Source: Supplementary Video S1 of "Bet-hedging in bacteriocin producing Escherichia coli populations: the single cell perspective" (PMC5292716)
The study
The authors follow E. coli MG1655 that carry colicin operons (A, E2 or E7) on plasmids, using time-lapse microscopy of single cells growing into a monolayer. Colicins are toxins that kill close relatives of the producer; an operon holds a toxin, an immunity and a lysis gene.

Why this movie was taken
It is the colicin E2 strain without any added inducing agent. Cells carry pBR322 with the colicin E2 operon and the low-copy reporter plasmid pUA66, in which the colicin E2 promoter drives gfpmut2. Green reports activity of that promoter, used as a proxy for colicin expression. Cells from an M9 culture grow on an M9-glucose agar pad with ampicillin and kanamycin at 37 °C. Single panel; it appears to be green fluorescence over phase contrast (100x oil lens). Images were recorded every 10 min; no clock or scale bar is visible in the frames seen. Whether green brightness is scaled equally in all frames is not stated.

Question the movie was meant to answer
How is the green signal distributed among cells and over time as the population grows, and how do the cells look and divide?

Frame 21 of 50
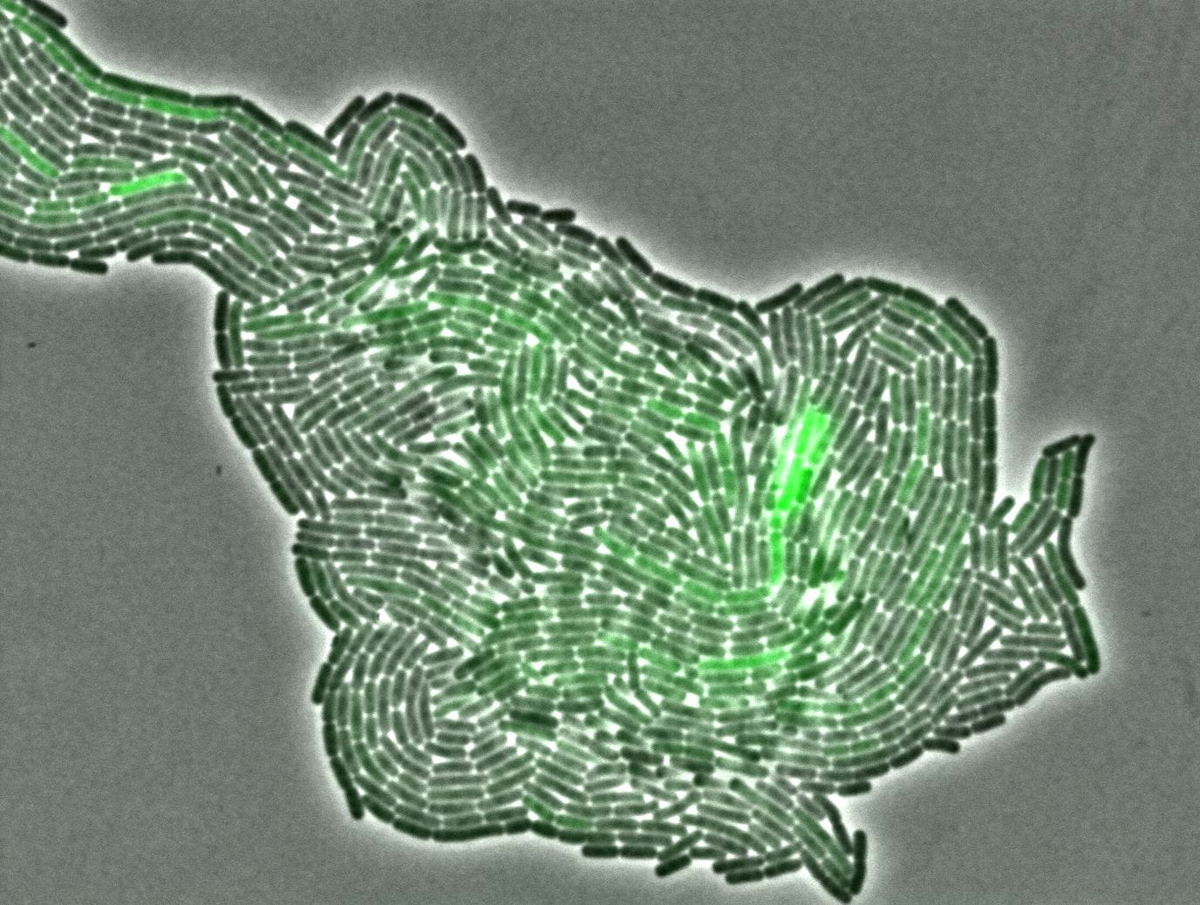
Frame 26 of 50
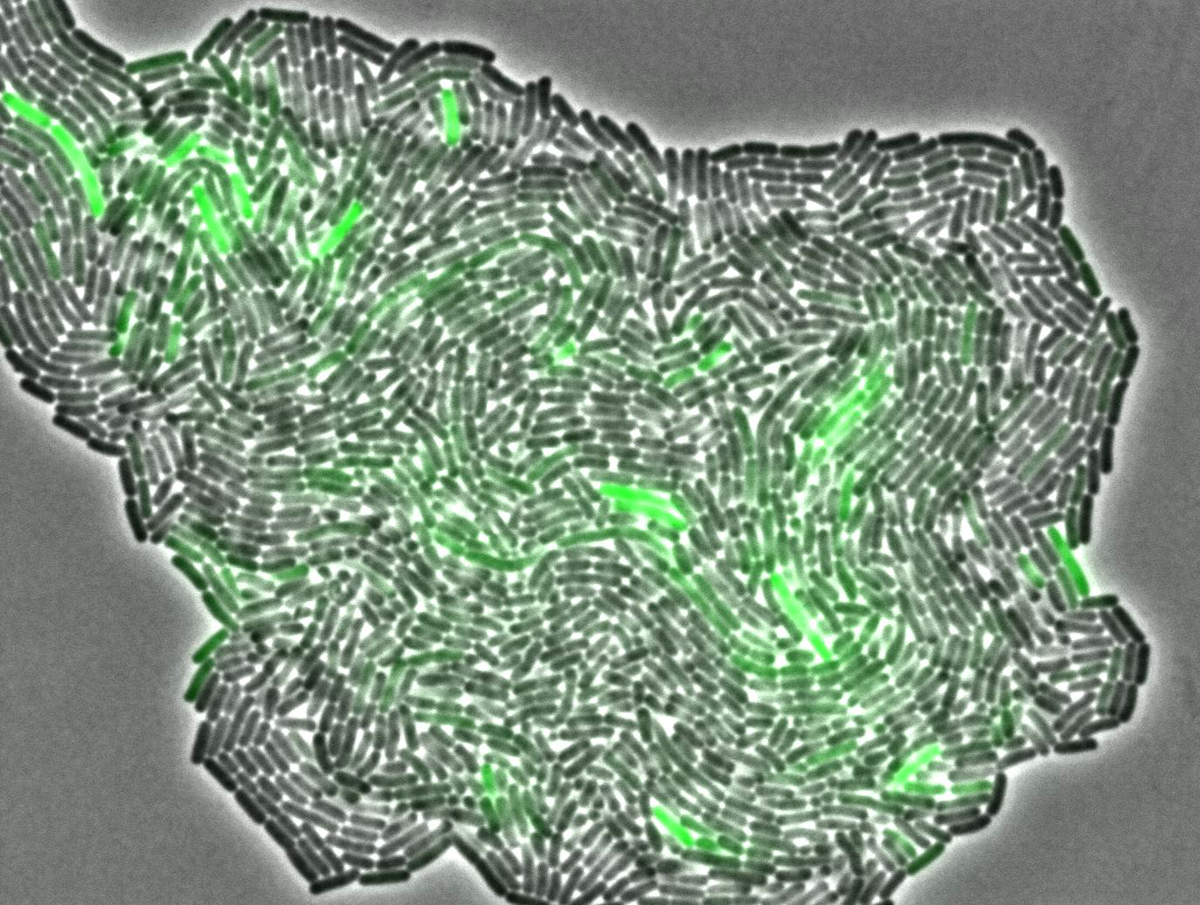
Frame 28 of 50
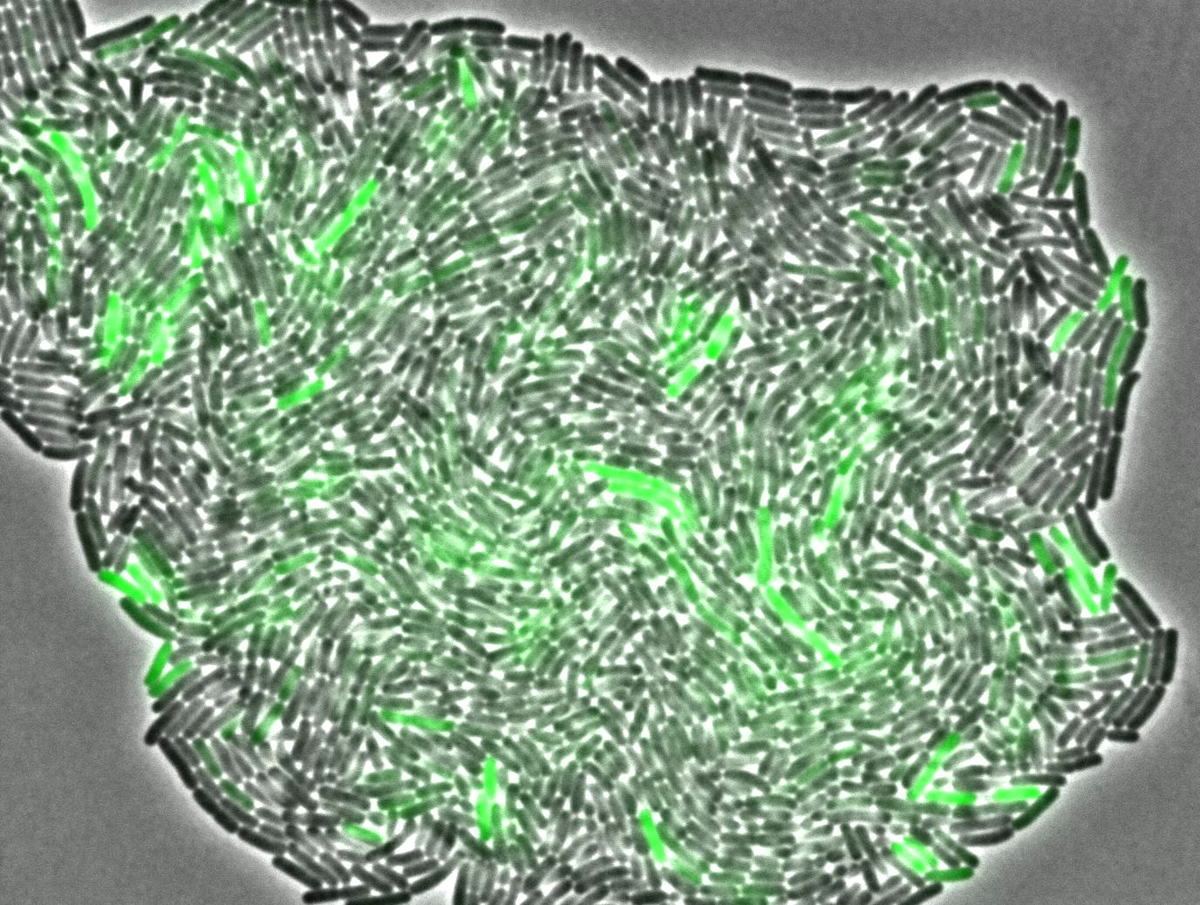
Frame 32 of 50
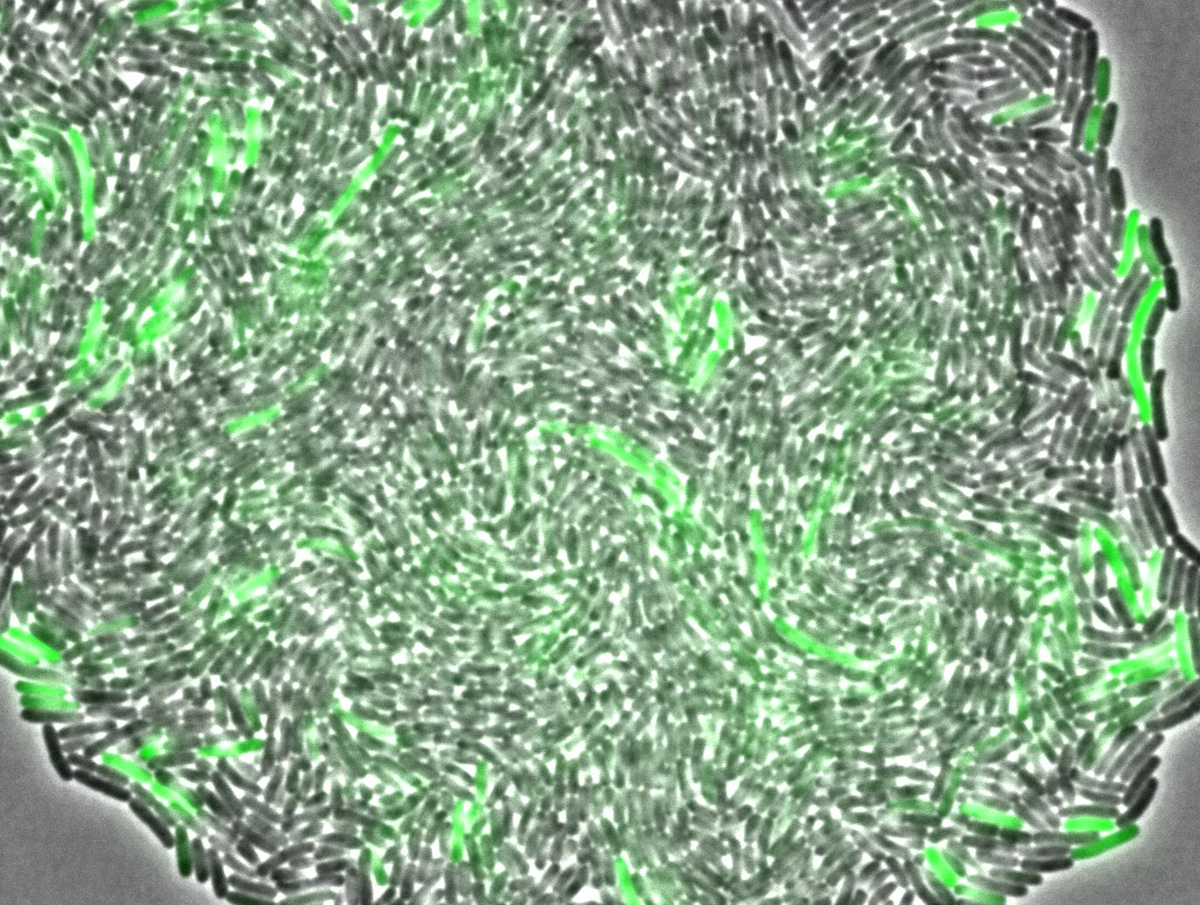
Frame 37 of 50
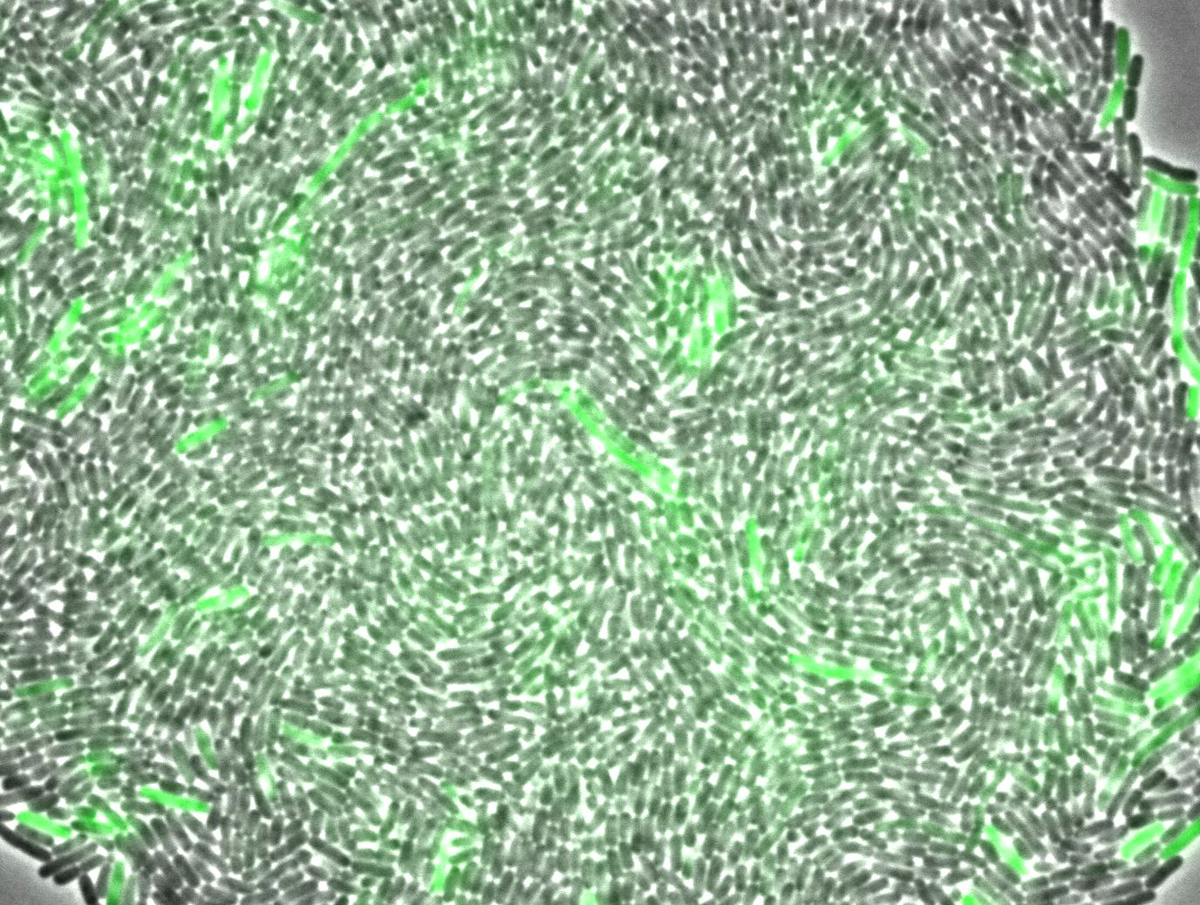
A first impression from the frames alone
A colony-wide burst of separate activations within about 30-40 min, followed by near silence. Seen: bright rods and patches rise from about 25 at frame 26 to about 65 at frames 29-30, in places far apart, then few new ones appear. This rise is steeper than the roughly 10% per ten minutes gain in visible area, so more cells alone may not explain it. Inference: a shared cue, such as nutrient decline, may have briefly raised promoter activity or SOS probability, and activity then stopped as synthesis ran down. Cumulative excitation light causing DNA damage is another shared cue. In other work without inducer, expression of colicin E2 rose on entry to stationary phase.

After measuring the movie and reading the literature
Toxin-gene switch-ons surge, then stop, as colony crowds
In one growing E. coli colony, 60 of 102 counted switch-ons of a colicin E2 reporter fell within four frames (about 40 minutes) and only 17 in the remaining 21 frames, although the colony kept expanding more slowly for over two hours; the cause was not tested.

Colicin E2 is a toxin that a few cells in a clone make, under a promoter that answers to DNA damage. The movie follows one colony in which green marks that promoter. The reader saw many cells light up within 30-40 minutes, then almost none. What no movie here can test is why: nutrients, SOS activity and light dose were not varied, and there is no second uninduced E2 colony.

The observation holds in this colony. Bright objects rise from 20 at frame 26 to 57 at frame 29. Optical flow separated new activations from old: of 102 in frames 20-50, 60 fell in frames 26-29 and 17 in frames 30-50. Per area the rate rose about 2.6-fold, then fell about tenfold. The rise is modest, weaker at a lower threshold, and a ramp: frame 23 already has ten events. The stop is the stronger feature. At least 54 of 60 synthetic rods were recovered in every trial, so silence is not blindness. Display gain changes before frame 24, but background and dark rim cells are steady from 24 to 35, and rods brighten beside neighbours that stay dark.

I favour growth-phase control, at 55%. Expansion slows from frame 30 and ends near 47; cells shrink; lit cells stop gaining green near frames 29-30. Three results speak against a simple version. Expansion had recovered to near its peak at frame 29, when activation was highest. It was still about 60% of peak when activations reached zero. Cells also shrink in the colicin A and E7 movies without a burst at that time, so shrinkage is not specific. Light damage remains possible, at 15%: illumination continued after activations stopped, but no dose was varied.

Repetition fails: the E7 movie has a late rise under changing gain, and colicin A has none. The operon-free control never becomes dense.

The source paper calls the number of expressers roughly constant and switching spontaneous, and its E2 lineages end at the 16th time point. I found no report of this event in its text, Figs 1 and 4, Fig S5 or the supplement text; other figures were read by caption only. The nearest paper I opened, PMC4161892, already shows the E2 promoter rising from 22% of exponential to 50% of stationary cells in M9-glucose. What is left as new is timing: a short window of activation in a surface colony that closes while expansion continues. I call that a new case of a known kind, in one colony. Raw-fluorescence counts in the duplicate colonies, with constant glucose and lower light, would decide it.

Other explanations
1. Accumulating light damage (15%). For: a shared dose, rising with time; falling synthesis could explain the stop. Against: illumination continued through frames 30-50 with 17 new events; colicin A under the same stated 10-min protocol has no late burst, though it is a different promoter. Control S4 shows about two lit lineages in 100 frames but is never dense and its frame interval is uncertain. No dose test is possible here.
2. Constant per-cell hazard plus more cells (10% for the rise; cannot explain the stop). For: area grows, cells shrink, and the rise is only 1.6-2.8x depending on threshold and baseline. Against: the rate is already per area. A true per-cell rate was not obtained.
3. Colicin self-induction, with retained or released E2 nuclease damaging DNA (10%). For: siblings and neighbours light together; clustering at frame 29. Against: scattered sites in 26-28; lysis is rare in M9-glucose.
4. Display scaling (<5%). Real before frame 24; flat background, dark neighbours and rod tracking exclude it for 24-35.
5. Lost detection in the multilayer (<5%): at least 54 of 60 synthetic rods recovered in each trial.

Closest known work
Nearest: PMC4161892 (opened in passages). Same: colicin E2 promoter reporter, M9-glucose, induced fraction rising along the growth curve (22% to 50%), lysis about 1%. Different: flow cytometry of cultures and accumulated reporter, described as gradual. Left as new: the per-frame timing of new activations in one surface colony and their near stop while expansion continues; I saw neither in the passages read.
PMC5292716 (source, opened): same movie; E2 lineages stop at time point 16.
PMC2994835 (opened in passages): heterogeneity of colicin promoter-gfp, sampled at early stationary phase; a snapshot.
PMC4353708, PMC5157957 (search abstracts only, not opened): single-cell E2 expression after DNA damage.
PMC4482635 (abstract only): AsnC with LexA times colicin E8 induction; a possible route, untested here.

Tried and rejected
Counting bright blobs alone cannot separate new from persisting cells; flow-based matching replaced it. Frames 13-17, where every cell looks green, are a display-gain effect because background rises in step. Counts before frame 24 are gain-affected; higher gain should ease detection, so I infer the rise is not overstated, but this was not tested. S3 counts (11,4,23,21,28,5,8 in frames 29-35) were not accepted as a repeat: rim p10 varies from 3 to 21 and the field jumps. S2 (7,3,0,0 in frames 29-32) counts against generality. Body counts per area did not rise and gave no usable per-cell rate. Body size falls in all three uninduced colicin movies, so I dropped it as specific evidence.

